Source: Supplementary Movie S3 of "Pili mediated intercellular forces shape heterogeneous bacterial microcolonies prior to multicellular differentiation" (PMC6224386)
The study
The authors film how N. gonorrhoeae cells, which pull on each other with retractile type IV pili, assemble into roughly spherical microcolonies, and compare the films with a single-cell computer model.

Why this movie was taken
It shows how single cells are detected and tracked within one microcolony. Wild-type (MS11) unlabelled cells were mixed with about 5 to 10% fluorescently labelled cells; which fluorescent protein is not stated for this movie. There are three panels. Left: fluorescence, with red circles apparently marking detected cells. Centre: fluorescence, with red lines apparently showing the tracks. Right: DIC (transmitted light) view of the colony, with red dots at the detected positions. Fluorescence was taken at 1 Hz and DIC at 0.1 Hz, so the DIC image should update less often. The colony's centre of mass, found from DIC and interpolated, was used in tracking to reduce effects of whole-colony drift. The printed clock runs from 1 to 100 s. Scale bar length is not stated for the movie (10 µm in the related figure).

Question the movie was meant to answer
How do individual cells move within a microcolony, and does this depend on where they are in it?

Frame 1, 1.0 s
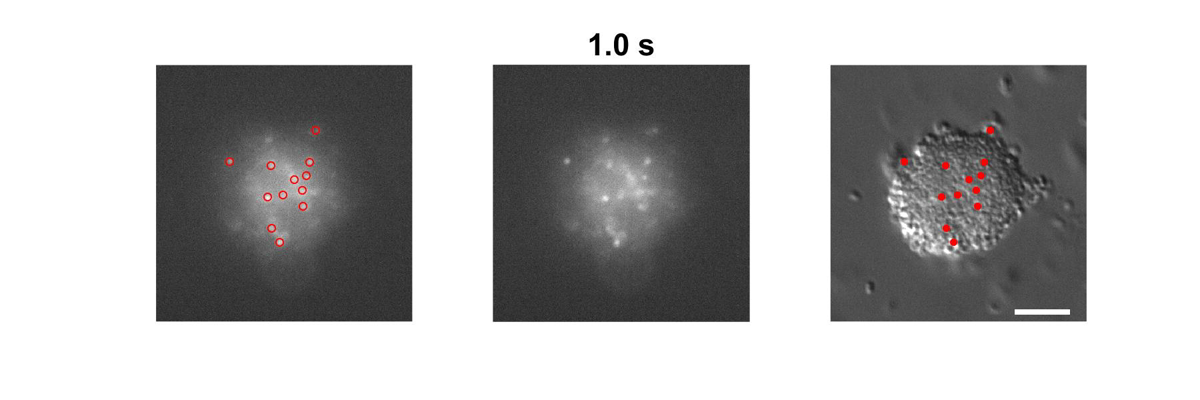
Hundreds or more gonococci are holding one another in a compact, roughly round microcolony, whose cobbled surface in DIC is packed cells. Each cell extends type IV pili, thin filaments that bind pili on its neighbours. From other work, the PilT motor retracts a pilus by disassembling it at its base, with forces that can exceed 100 pN. Bonds form and rupture continually, so the colony is an active material: pulling creates cohesion and rounds it up, while bond turnover lets cells change partners. A cell deep inside is pulled from all sides, whereas a surface cell has neighbours only inward, so the two may move differently. That is what the sparse labelled cells will test.

The colony is already well assembled, about 25 µm across if the bar is 10 µm, though a small knobbly projection and loosely attached rim cells suggest that rounding or recruitment is incomplete. A few cells or pairs remain outside. Twelve labelled cells are detected, most within the colony's projected interior and two at its margin. The diffuse glow probably comes from labelled cells above and below focus, so a central position implies the core only if the focal plane cuts mid-colony. There are no tracks yet, so mobility is still unknown.

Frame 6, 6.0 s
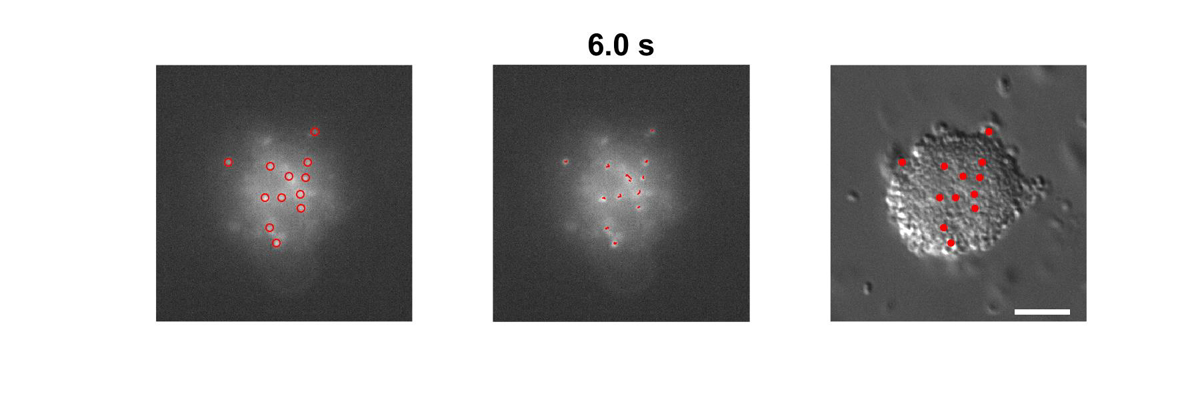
Neighbours are holding each gonococcus nearly in place over these 5 s. Most tracks are short stubs, roughly half a micrometre in extent if the bar is 10 µm, so the cells have not visibly changed places. From other work, a single pilus retracts at 1 to 2 µm/s (PMC3691265), so free cells could have gone much further. Probably many pili pull each cell in opposing directions, their forces largely cancel, and packed neighbours block what remains.

Most of the labelled cells shift the same way by 0.2 to 0.5 µm, which suggests the whole colony is drifting or turning slightly. DIC, unchanged here, cannot check this.

One interior track hops about 1.4 µm between 1 and 2 s, then goes partly back. A retraction after a bond ruptured could do that, but two detections about 1.6 µm apart appear there at 4 s, so the tracker probably switched between crowded cells. The faint upper rim cell is missed from 2 to 4 s although its signal stays visible, then is found again almost where it was, so it never left. Core and rim cells cannot yet be told apart.

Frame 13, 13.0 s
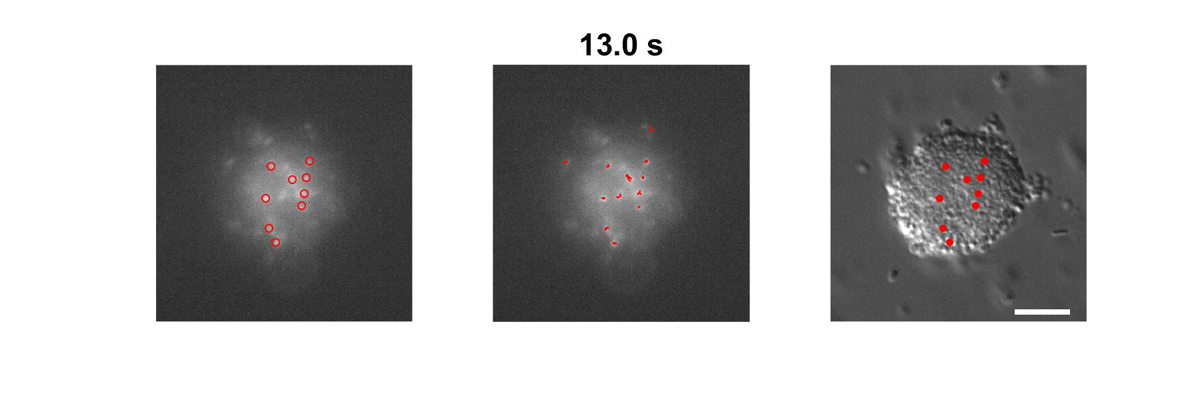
Two labelled rim cells have begun to step more than most of their interior counterparts, the first hint here that mobility depends on position. The upper rim cell stays nearly still until 10 s, then steps outward and sideways, by about 0.8 µm at 12 s and 1.5 µm at 13 s. Its signal was at first drawn out toward the colony, and as it moves a second labelled cell becomes resolved about 2 µm inward of it, so the tracked cell is swinging away from a neighbour that stays behind. The left rim cell hops about 0.8 µm between 9 and 10 s and is back by 12 s. They move in different directions while most interior tracks stay within half a micrometre, so whole-colony drift alone is a poor explanation. With few neighbours, a surface cell probably loses its balance of forces whenever one pilus bond breaks, and the remaining pili pull it to a new place.

Most interior cells remain caged. One shifts by up to about 1 µm, so the core may not be frozen, though this is the crowded site where detections may switch.

Both rim cells and one interior cell lack detections at 13 s, but the rim cells remain visible, so they have not departed. The refreshed DIC shows the same outline and side projection, so local rearrangement has not visibly reshaped the colony.

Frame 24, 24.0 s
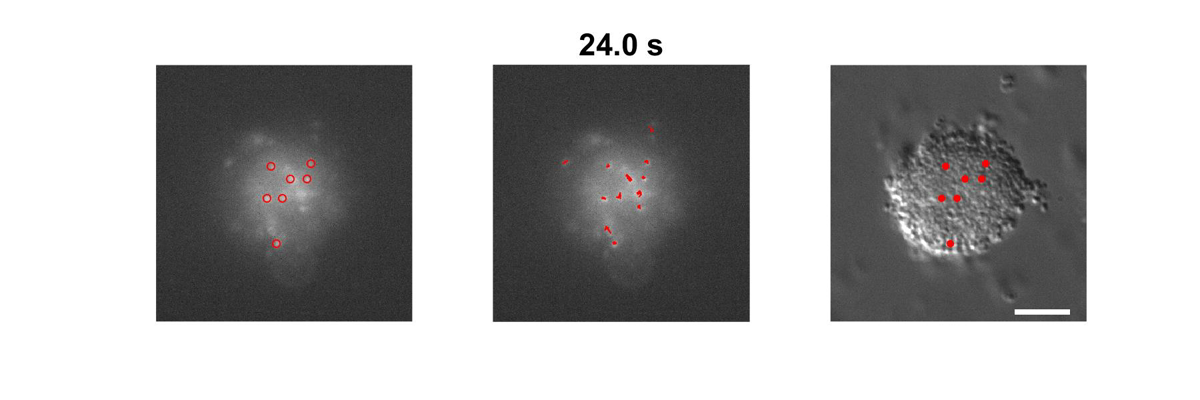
The packed gonococci are jostling within their cages rather than travelling. Most interior tracks thicken or fold back over the same spot, so after 24 s cells have covered about 1 µm or less, roughly a cell diameter if the bar is 10 µm. Probably, each pilus release or retraction nudges a cell, and neighbours pull it back before it can exchange places.

One cell near the colony's lower edge appears to jump 1 to 1.5 µm by 17 s, then is found at its old position from 18 s. Faint spots lie beside it, so the tracker may have switched briefly to another cell; an elastic pull and recoil is also possible.

Both rim cells stay visible when undetected. The left one hovers within about 1 µm of its site. The upper one, faint and probably out of focus, wanders by about 1 µm on the outer side of its labelled neighbour, so its frozen track hides real movement. The hint of edge mobility remains weak. By 22 s, refreshed DIC shows several unattached cells displaced or gone, while the colony broadly keeps its outline and projection.

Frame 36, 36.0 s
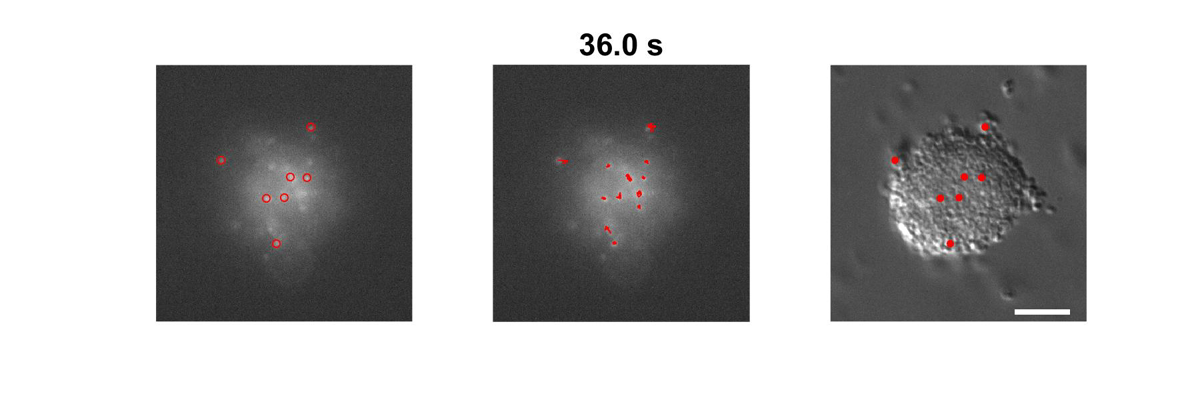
The loosely held rim gonococci are now out-moving the core, which strengthens the earlier weak hint of edge mobility. The upper rim cell, detected again from 26 s, shuttles back and forth by up to about 1.5 µm within a few seconds, filling out its track without leaving the colony. The labelled neighbour about 2 µm inward of it stays put, so even within this small knot mobility seems higher farther out. The left rim cell, faint but visible between detections, leaves its site after about 30 s and by 36 s lies almost 2 µm outward of its last tracked position; its continuous signal makes a switch to another cell unlikely.

Most central cells jitter by a few tenths of a micrometre around fixed spots, as expected if they are caged; larger hops recur at the crowded site where detections may switch. The cell near the lower edge is just as still, so a margin position in projection does not guarantee mobility; it may be better embedded. Probably, having few pilus partners lets each release or retraction swing a rim cell further.

DIC refreshed by 32 s shows the lower-left rim smoother and the side projection rearranged, consistent with peripheral cells being reeled in, though a focus shift could contribute.

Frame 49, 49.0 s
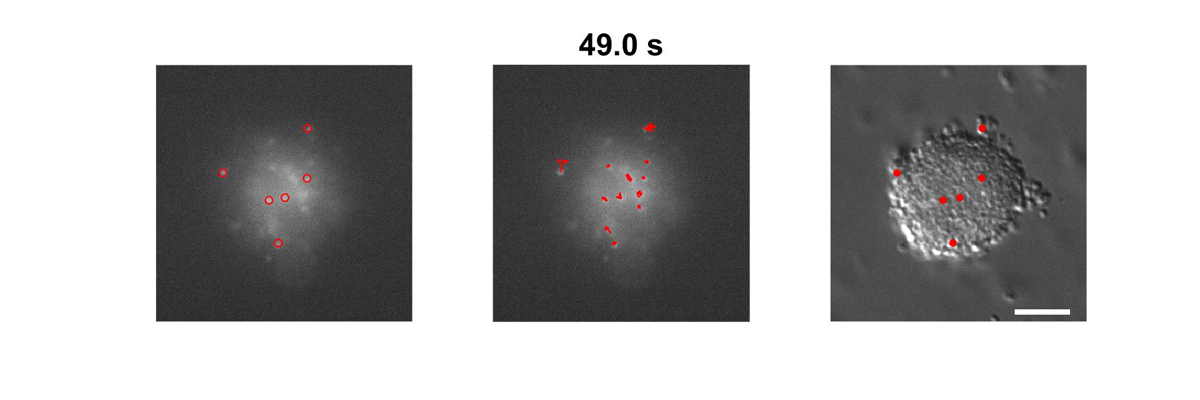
The left rim gonococcus is snapped back and then carried along the colony edge, while interior cells stay caged, so the gap between rim and core has widened. Between 36 and 37 s it returns inward by about 2 µm, a speed within the 1 to 2 µm/s known for single-pilus retraction (PMC3691265), so one pilus could have pulled it in; recoil of a stretched bond is also possible. From 38 to 49 s it then moves nearly 3 µm along the rim at an almost constant distance from the colony centre, including about 1.4 µm between 47 and 49 s. Its signal stays visible between detections, so this is very probably one cell. Steps and pauses would fit one pilus retracting while the others detach or hold.

The upper rim cell instead shuttles sideways, by about 1.3 µm between 45 and 47 s, probably tethered within its small knot of cells. Interior and lower-edge cells stay within less than 1 µm, mostly 0.3 to 0.8 µm, so whole-colony drift cannot explain the rim motion.

DIC refreshed by 43 s shows the side projection rearranged into a broader cluster around a stable main outline. Loosely packed peripheral cells are evidently changing arrangement faster than the body of the colony.

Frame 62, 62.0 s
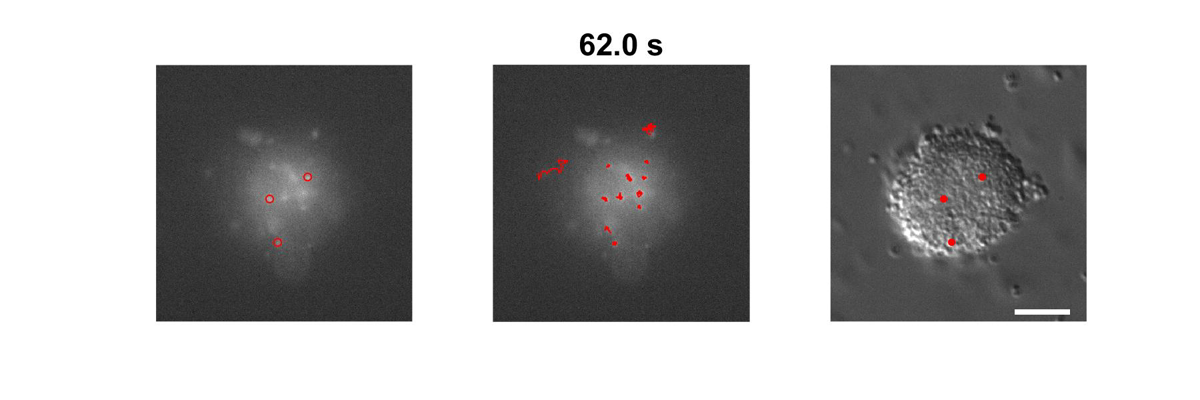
Peripheral gonococci are now changing their attachment in opposite directions while the core stays caged. The left rim cell pauses at 50 to 51 s, then heads away from the colony, advancing almost 4 µm (if the bar is 10 µm) in about 7 s, until it lies clear of the outline. It is last detected at 59 s. Its signal then weakens, which suggests it is leaving the focal plane, and by 62 s the faint spot is about 1 µm closer to the colony again. Probably several inward pilus bonds released, letting it swing out on a slack tether or pull itself out with pili stuck to the coverslip or another cell. From other work, most gonococcal pili are only about a micrometre long (PMC8914258), so it is at the limit of what an ordinary tether would span. DIC, refreshed by 62 s, shows small cells off this rim, but none can be matched to it securely.

The upper rim cell slides inward and sideways by about 1.4 µm between 57 and 60 s, up against its inner neighbour, which is no longer resolved separately. Their knot of cells sits flatter against the colony at 62 s, consistent with pilus retraction reeling it in. Detected interior and lower-edge cells stay within about 0.8 µm, so weak attachment, rather than drift, best explains the contrast.

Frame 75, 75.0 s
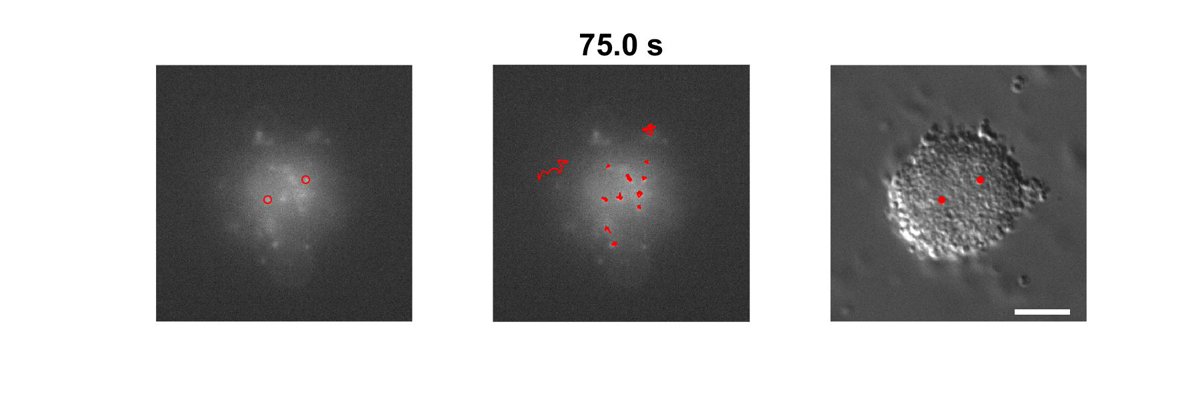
The left rim gonococcus has come back to the colony, so its excursion was a reversible detachment rather than an escape. Untracked and faint, its probable signal moves steadily inward from 62 s, covers nearly 3 µm by about 71 s, and settles at a rim site that held no labelled cell before, about 2 µm along the edge from where it left. Pilus retraction reeling it in is the likely cause; the weak signal at 65 to 66 s leaves a little doubt about identity.

The upper rim cell stays near its old site, detected until 66 s, still sharp at 67 to 68 s and then blurred, as if leaving focus. Another labelled cell appears from 66 s about 2.5 µm farther along the rim; both are visible together, so they are different cells. On the other side of the upper rim, an untracked labelled group swings as an elongated cluster, pointing sideways at 62 to 63 s and outward at 68 to 70 s, then is a compact pair from 71 s, consistent with tethered cells being pulled in or turning into focus.

The two interior cells detected at 75 s lie within about 0.6 µm of their 62 s positions, and the lower-edge cell shifts similarly by 73 s. Only one to five cells are found at these moments, probably because of bleaching or defocus, so most unchanged tracks cannot count as evidence of stillness. DIC, refreshed by about 71 s, shows unattached cells displaced or gone around an otherwise stable colony.

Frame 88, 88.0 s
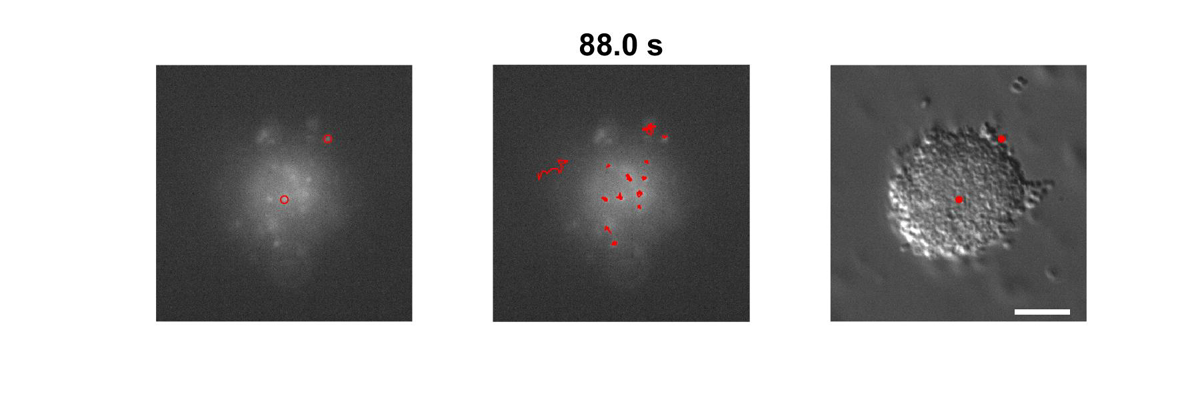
Loosely held gonococci at the upper rim keep shifting by small steps, while the interior cells recovered by the tracker remain caged. The neighbouring rim cell first seen at 66 s is now detected and followed as a new track from 81 s. It moves by about 0.8 µm by 84 s, then partly back by 88 s, like a cell swinging on few pilus bonds. Two other labelled signals share this part of the rim. One, probably the inner neighbour known from the start, holds its place. The other reappears from 81 s as a blurred spot about 2.5 µm farther out, and is probably the originally tracked cell, swung outward and out of focus. The returned left cell stays at its new rim site until about 85 s, then fades from view.

The repeatedly detected upper interior cell stays within about half a micrometre, and the lower-edge cell, found at 78 and 86 s, is at its former site. Stable bond numbers are not needed for this: pili can turn over while packed neighbours keep their positions.

DIC, refreshed by 84 s, shows the side projection drawn into a thinner, more pointed shape, so peripheral cells are still rearranging without visibly reshaping the main body.

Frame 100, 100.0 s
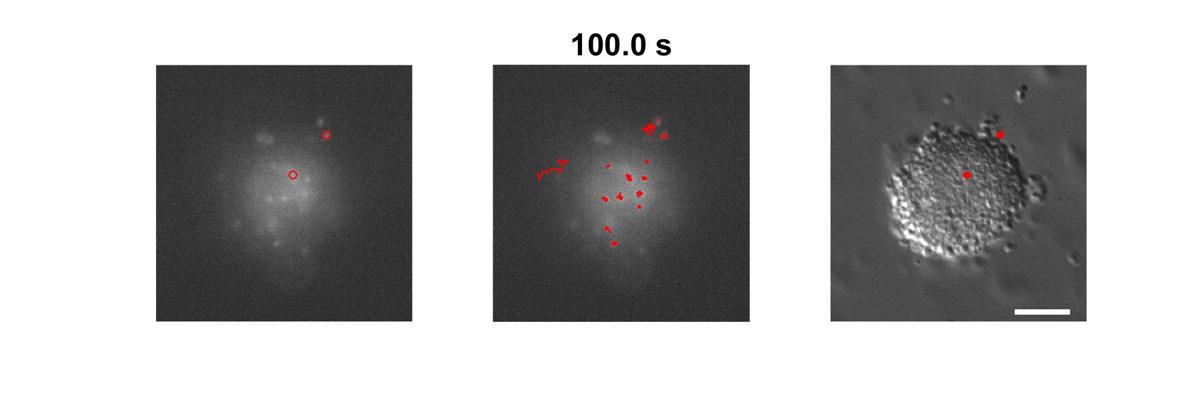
The side projection has become a compact, rounded cluster against the colony, probably because pilus retraction shortened its thin tip once competing bonds let go. DIC refreshed by 92 s shows the point replaced by a knob reaching up to about 1 µm less far; the image then stays unchanged, so the speed is unresolved, and a tilt or focus change could contribute.

At the upper rim, the outer cell sharpens and is detected together with the newer tracked one at 89, 98 and 99 s. It lies 2 to 2.5 µm outward of the centre of the old track, so if it is the original cell it has been let out on a longer tether. The newer one steps about 0.9 µm between 88 and 92 s, then jitters, while the inner neighbour of the pair stays where it was. The interior cells found again stay within about half a micrometre.

Over 100 s, then, weakly attached peripheral cells rearrange while detected interior cells remain caged. Tracked interior cells are typically displaced no further over 5 s than over 1 s, about 0.25 µm, near the tracking noise, whereas the two main rim tracks typically gain 0.8 to 1 µm in 5 s. This is consistent with mobility falling as pilus partners and neighbours increase, as a model of such colonies also finds (PMC8132470). With few rim tracks and many missed detections, this movie alone cannot give a graded dependence on depth.

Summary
Gonococci in this microcolony hold together by type IV pili that, from other work, bind neighbours' pili and retract. Opposing pulls and close packing probably cage interior cells, while cells with few partners swing, slide or let go and are pulled back. Already compact and about 25 µm across at 1 s (if the bar is 10 µm), the colony keeps its main outline to 100 s. Interior cells mostly jitter within about half a micrometre, occasionally about 1 µm, with no clear exchange of places. Rim cells begin larger steps at 9–13 s. The upper one shuttles by up to about 1.5 µm from 26 s, beside an inner neighbour that stays put. The left one steps out by 35–36 s, snaps back about 2 µm within 1 s, slides nearly 3 µm along the edge by 49 s, moves almost 4 µm outward between 51 and 59 s, and then, as a faint untracked spot, returns to a new rim site by about 71 s. Loosely packed peripheral cells rearrange too: the side projection broadens by 41 s, thins to a point by 81 s and becomes a rounded knob by 91 s. The bulk thus holds its shape while its edge remodels.

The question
Detected interior cells move little and return to the same spots, whereas loosely attached rim cells take larger steps, so mobility appears to depend on position. Typical interior displacement is about 0.25 µm over both 1 s and 5 s, near the tracking noise, while the two main rim tracks reach 0.8–1 µm in 5 s. The movie answers the question partly. At 13 s the difference is only a hint; by 49 s the rim tracks are clearly larger. Different directions of rim motion argue against whole-colony drift. The lower-edge cell and the upper rim cell's inner neighbour, however, stay nearly still, so attachment or true depth probably matters more than projected position. A model of such colonies links surface mobility to fewer and more variable pulling pili, shorter pilus lifetimes and lower cell density (PMC8132470). Few rim cells, one focal plane and many missed detections (two cells found at 75 and 100 s) prevent a graded measurement; unchanged tracks often mean no data.

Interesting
First, the left rim cell leaves the colony outline and comes back about 2 µm along the edge. Detaching, reaching out and being reeled in could let edge cells change partners without being lost. I am fairly sure of the outward movement, moderately sure the returning spot is the same cell, and unsure whether it drifted on a tether or pulled itself out with pili on the coverslip. Labelled pili and a non-adhesive surface could separate these. Cells lacking PilT cannot form microcolonies (PMC5142622), so a test of retraction would need a weakened or switchable motor.

Second, the side projection broadens, thins and then rounds up within about 50 s while the main body keeps its shape. This could mean the periphery is more fluid than the core. I am fairly sure the shape changes, but tilt or focus could contribute. Fast three-dimensional imaging, with mutants of altered pilus number, would test it.

Third, the lower-edge cell stays as caged as interior cells, and in the upper knot an inner cell stays put while its neighbour 2 µm farther out shuttles. Local partner number may set mobility, making the rim uneven. This is tentative, because their depths are unknown. Three-dimensional tracking with neighbour counts would test it.

